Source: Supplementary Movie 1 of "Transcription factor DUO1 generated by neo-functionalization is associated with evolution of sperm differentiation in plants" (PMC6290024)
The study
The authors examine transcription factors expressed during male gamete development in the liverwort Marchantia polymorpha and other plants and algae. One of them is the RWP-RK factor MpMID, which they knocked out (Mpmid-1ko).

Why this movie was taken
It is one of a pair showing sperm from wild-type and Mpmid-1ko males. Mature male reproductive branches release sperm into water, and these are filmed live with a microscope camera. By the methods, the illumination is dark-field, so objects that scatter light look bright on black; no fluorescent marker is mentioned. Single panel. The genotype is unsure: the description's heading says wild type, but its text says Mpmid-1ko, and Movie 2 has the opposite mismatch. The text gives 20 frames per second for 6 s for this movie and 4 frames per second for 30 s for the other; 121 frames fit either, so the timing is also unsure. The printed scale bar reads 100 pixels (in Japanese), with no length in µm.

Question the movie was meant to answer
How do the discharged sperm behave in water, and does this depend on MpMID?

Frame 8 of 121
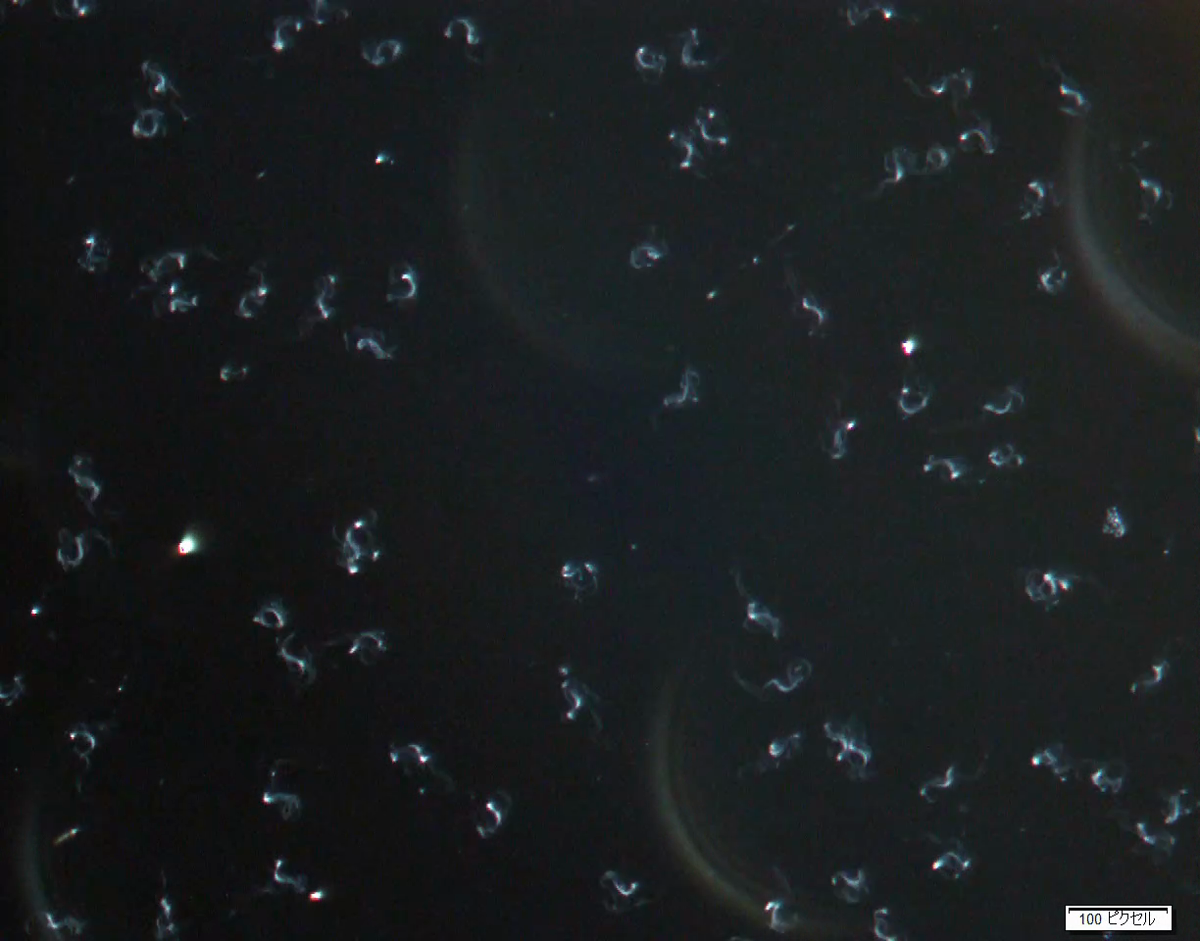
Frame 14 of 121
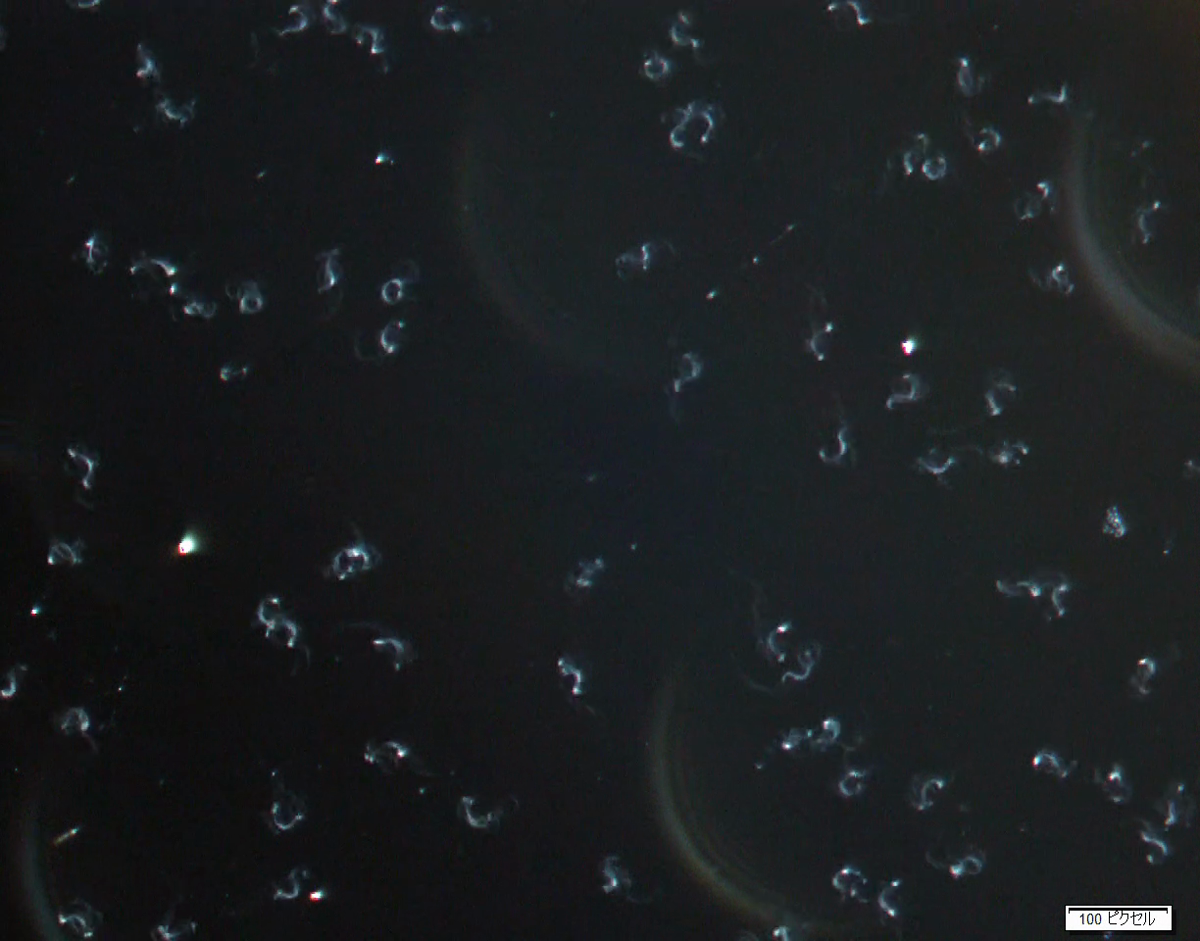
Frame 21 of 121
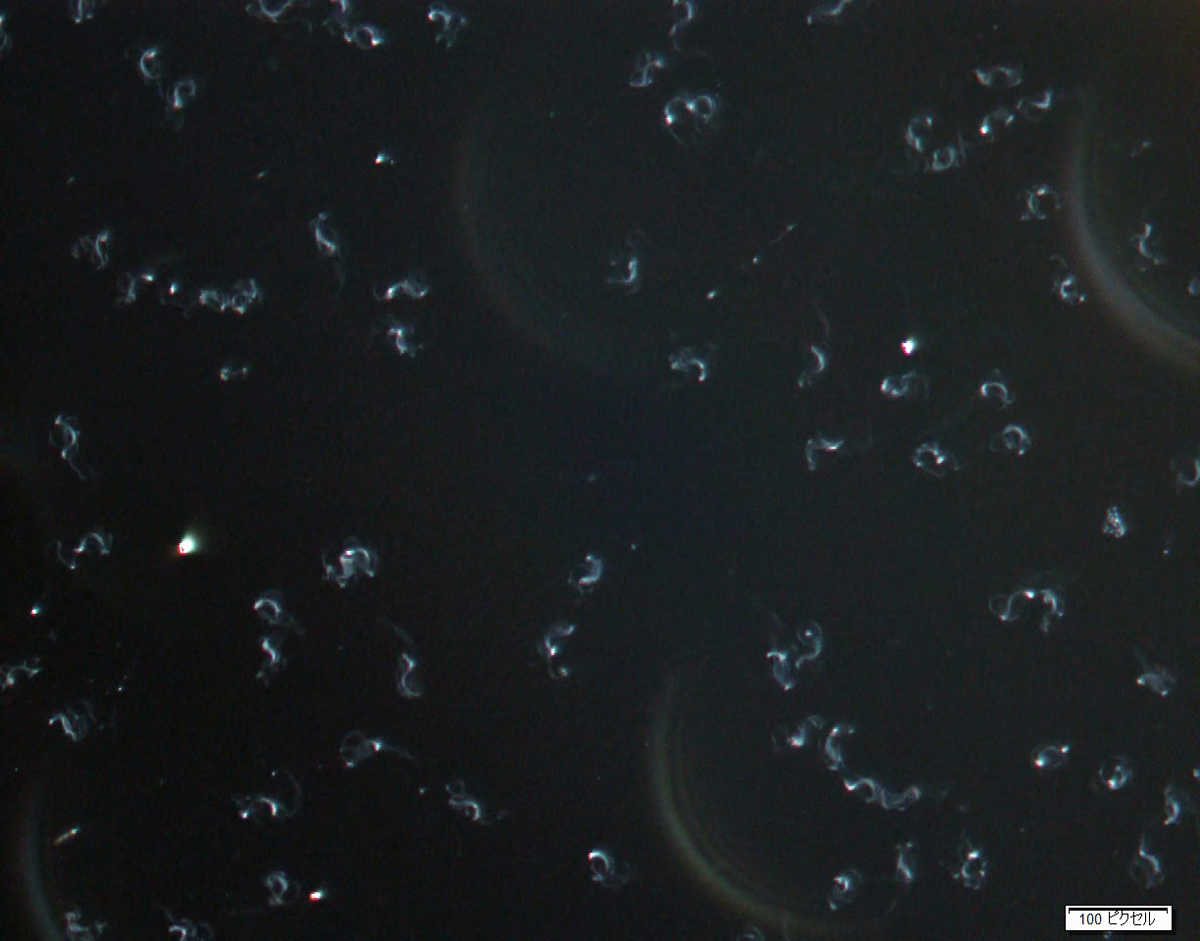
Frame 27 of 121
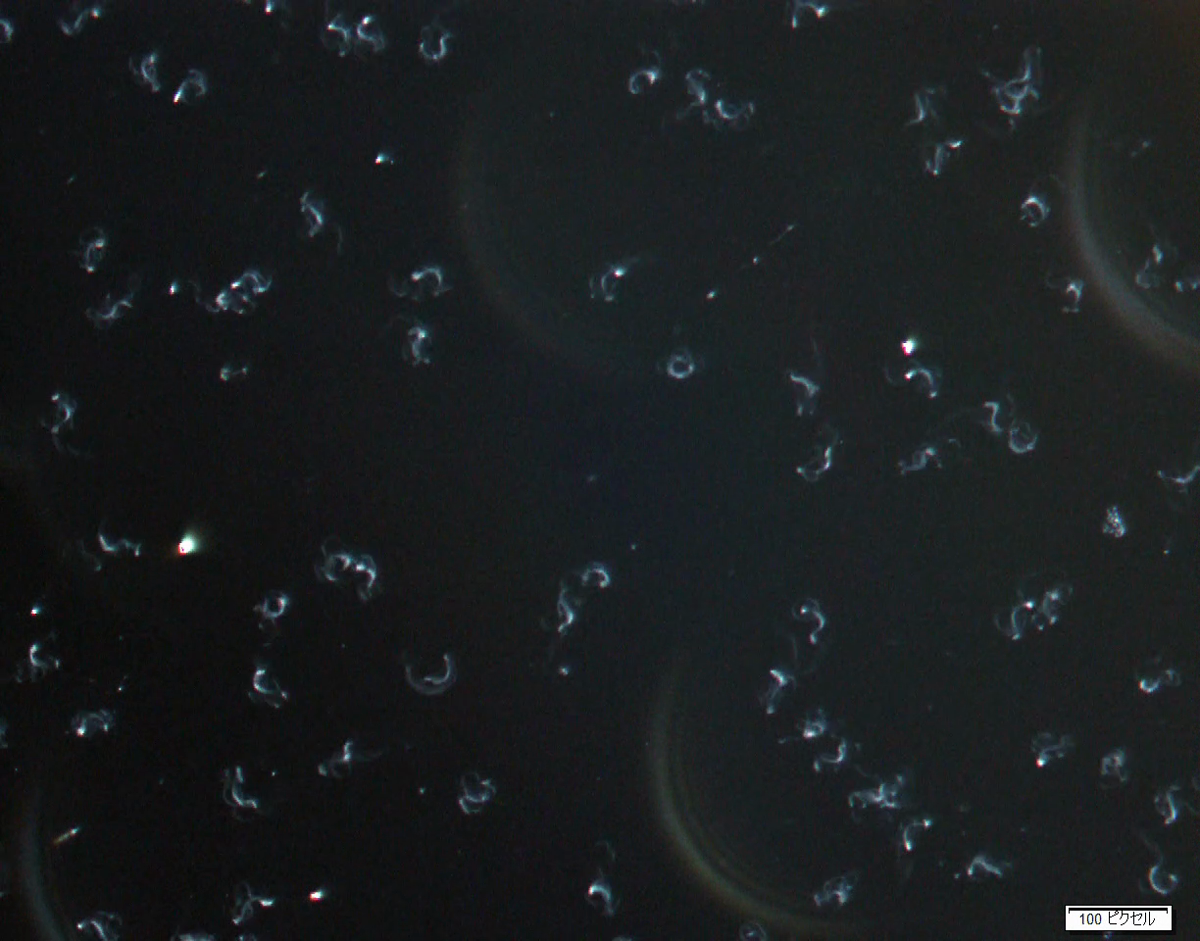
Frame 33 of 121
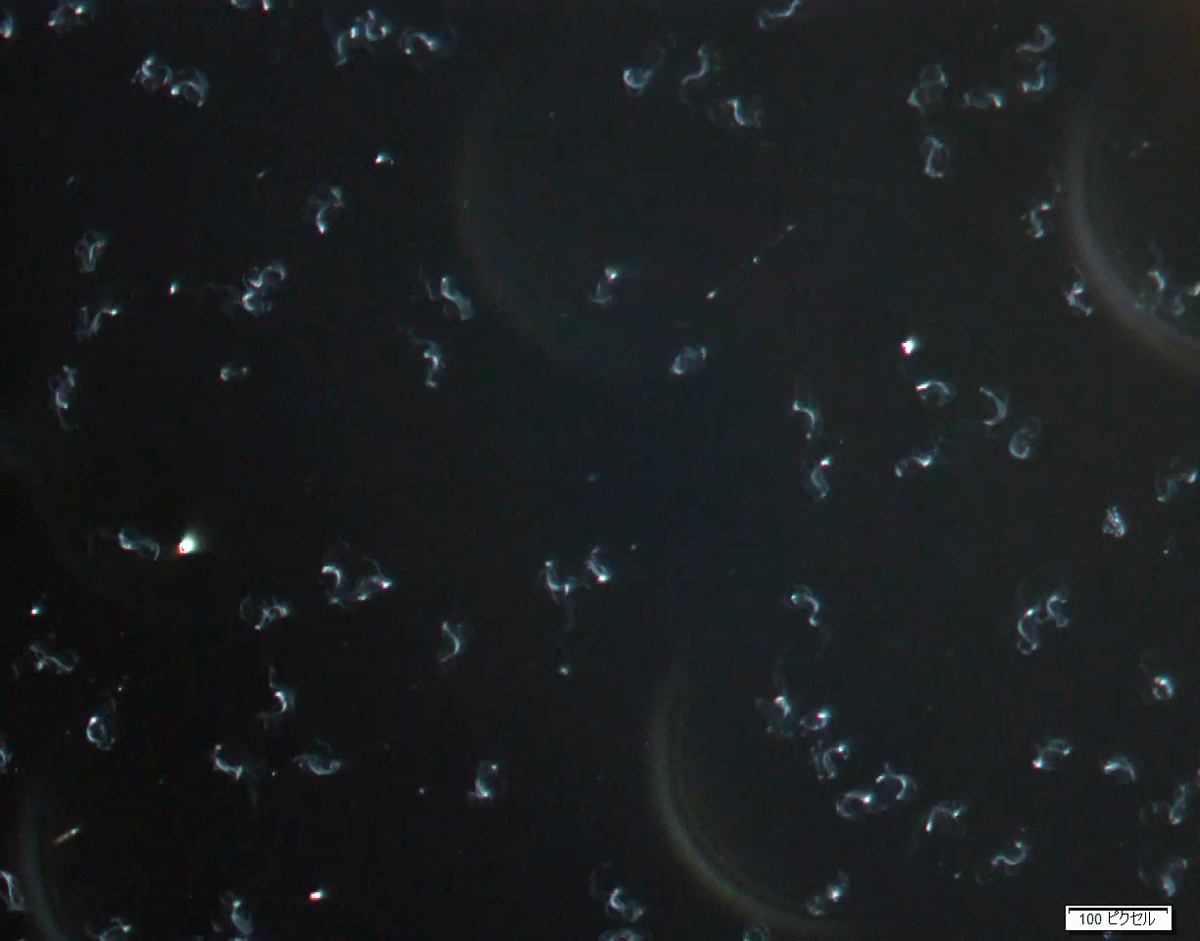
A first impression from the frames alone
The non-rolling sperm carries a fixed thin loop in front and a filament that lies along its path without visible beating. Seen: the faint loop at the leading end, with a brighter point in or beside it (frames 55-66 and 82-93), and the long smooth rear filament keep a similar form relative to the body over many frames, and the rear filament often bends back along the path just swum. A strongly beating flagellum would be expected to smear or change shape. Established: each sperm has two flagella inserted near the front. Inference: one flagellum may trail passively or beat with small amplitude while the other drives. The front loop could be a flagellum curled or stuck on itself, a coil of the body, or a retained membrane or cytoplasmic vesicle. Any of these lopsided structures could explain both the missing roll and the circling, beyond the glass-contact explanation in the notes.

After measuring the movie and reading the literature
One circling liverwort sperm keeps a front loop
One liverwort sperm (one cell of one movie) swims in circles without visibly rolling and keeps a thin closed outline at its front and a faint rear thread that bends slowly, but the movie is too slow to show whether either part is a flagellum that has stopped beating.

Three tests needed for the proposed mechanism cannot be run here: labelling the loop, filming the beat at high speed, and counting loops in verified genotypes. What follows describes one cell.

That sperm turns 1.52 times counter-clockwise while its shape in its own frame stays closely the same. At a lag of three frames its self-match is 0.96, against 0.61-0.88 in 25 other swimmers, and at eight frames 0.91 against 0.51-0.84. At twenty frames it is 0.76 and no longer stands out; three other tracks, and five of seven Movie 2 circlers, score higher. Absence of roll is therefore supported by short lags, registration and eye, not by every measure.

A closed ring about 10.5 pixels in radius persists at the leading end. A bright point sits in it at a fixed place, but varies about six-fold with heading on the screen, predictably from first pass to second. This fits directional dark-field scattering. The ring's own brightness also varies, in the opposite sense.

The rear filament is less fixed than claimed. It lies within about 2 pixels of the earlier path only in frames 76-100; elsewhere it stands 7-15 pixels away. It bends slowly over about 17 pixels. No fast wave is resolved, but nine ordinary swimmers in the gallery likewise show no resolved wave (by eye), and the filament is wider near the body. A beat averaged by the exposure is not excluded, so passive trailing is not shown.

Does the loop cause circling? At least two Movie 2 sperm circle nearly three times without a persistent closed loop. Nor is a ring-like outline unique: transient ones appear in Movie 2 circlers and in rolling sperm of this movie. A normal sperm held in one view could therefore look like this. Coiled nuclei and looping flagella in Figs 2 and 6 make that reasonable.

Marchantia flagella leave the anterior edge of the cell, so the loop lies where they insert. I give about 0.45 to an abnormal structure, such as a curled flagellum or remnant, and the rest to a beat envelope or normal anatomy.

The paper uses the movies only to support fertility of the mutant, and the passages found in its supplements do not discuss swimming form. The finding is one well-tracked cell of uncertain genotype, with the cause untested.

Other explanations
(a) Flagellum curled or stuck on itself: wall width like the filament after f70, constant radius, no clear second free flagellum. No label; ring brightness varies. About 0.25.
(b) Membrane or cytoplasm vesicle around the anterior tip: closed round outline. A larger round body exists in Movie 2 but does not swim. About 0.2.
(c) Envelope of an anterior flagellum beating conically, seen end-on: ring with central point; would mean vigorous beating. The steady narrow wall argues mildly against; exposure unknown. About 0.2.
(d) Ordinary coil or flagellar outline kept in view because the cell does not roll: supported by coiled nuclei and looping flagella in Figs 2c, 2e and 6d and by transient rings in other sperm. Against: the ring is fainter than and separate from the S-shaped body. About 0.35.
(e) Glass contact or an asymmetric beat is enough for circling: supported by loop-free circlers in Movie 2. Turning sense does not decide it: of 10 Movie 2 tracks with more than 1.5 turns, 7 are clockwise and 3 counter-clockwise; of 13 'consistent' circlers, 8 clockwise; some slow tracks may not be swimmers.
(f) Codec persistence or drift: unlikely, since the structure rotates 1.5 turns with the cell; the first 8 frames are poor.

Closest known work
PMC9947651 (opened, passages) is the nearest opened paper: Marchantia sperm anatomy (both flagella from the anterior edge, posterior plastid) and autophagy-dependent organelle reorganisation needed for motility. Same cell type; no circling or front loop in the passages read. What is left as new: one live sperm with a persistent front ring and no visible roll.
PMC10808223 (opened, passages): Marchantia mutant with impaired sperm development; no swimming form in the passages.
PMC11809349 (not opened, abstract): rotation keeps sperm with an asymmetric beat on a straight path; same mechanics, other cells.
PMC8249298 (not opened, abstract): asymmetric planar beat gives circular paths; other cells.
PMC5308837 (not opened, abstract): chiral shape and rotation give directional swimming in trypanosomes.
Nine searches found no report of such a Marchantia sperm; titles and abstracts only, and older bryophyte literature is mostly not in the collection.

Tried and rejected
Rotating ring template to count loops: the circler took the top 6 scores (0.78-0.93 over its 10 frames), but over 2,000 peaks per movie exceeded 0.6 and others reached 0.90, so it gives no prevalence (a check returned nothing). One circle fit to all frames was poor (radius 38 px, sd 13) as the centre drifts; windows give 29-53 px. Automatic tracks broke where cells cross; their circler counts in this movie (7, of which 5 clockwise) include edge tracks and were not used. Frame-to-frame filament sd (4.1 px) is contaminated by a neighbour in f22-27. My earlier claims that the loop is unlike anything in other sperm, and that lag correlation separates the cell at all lags, did not survive re-reading checks. Beat frequency, flagellar number and true speed cannot be measured: timing, exposure and pixel size are uncertain.

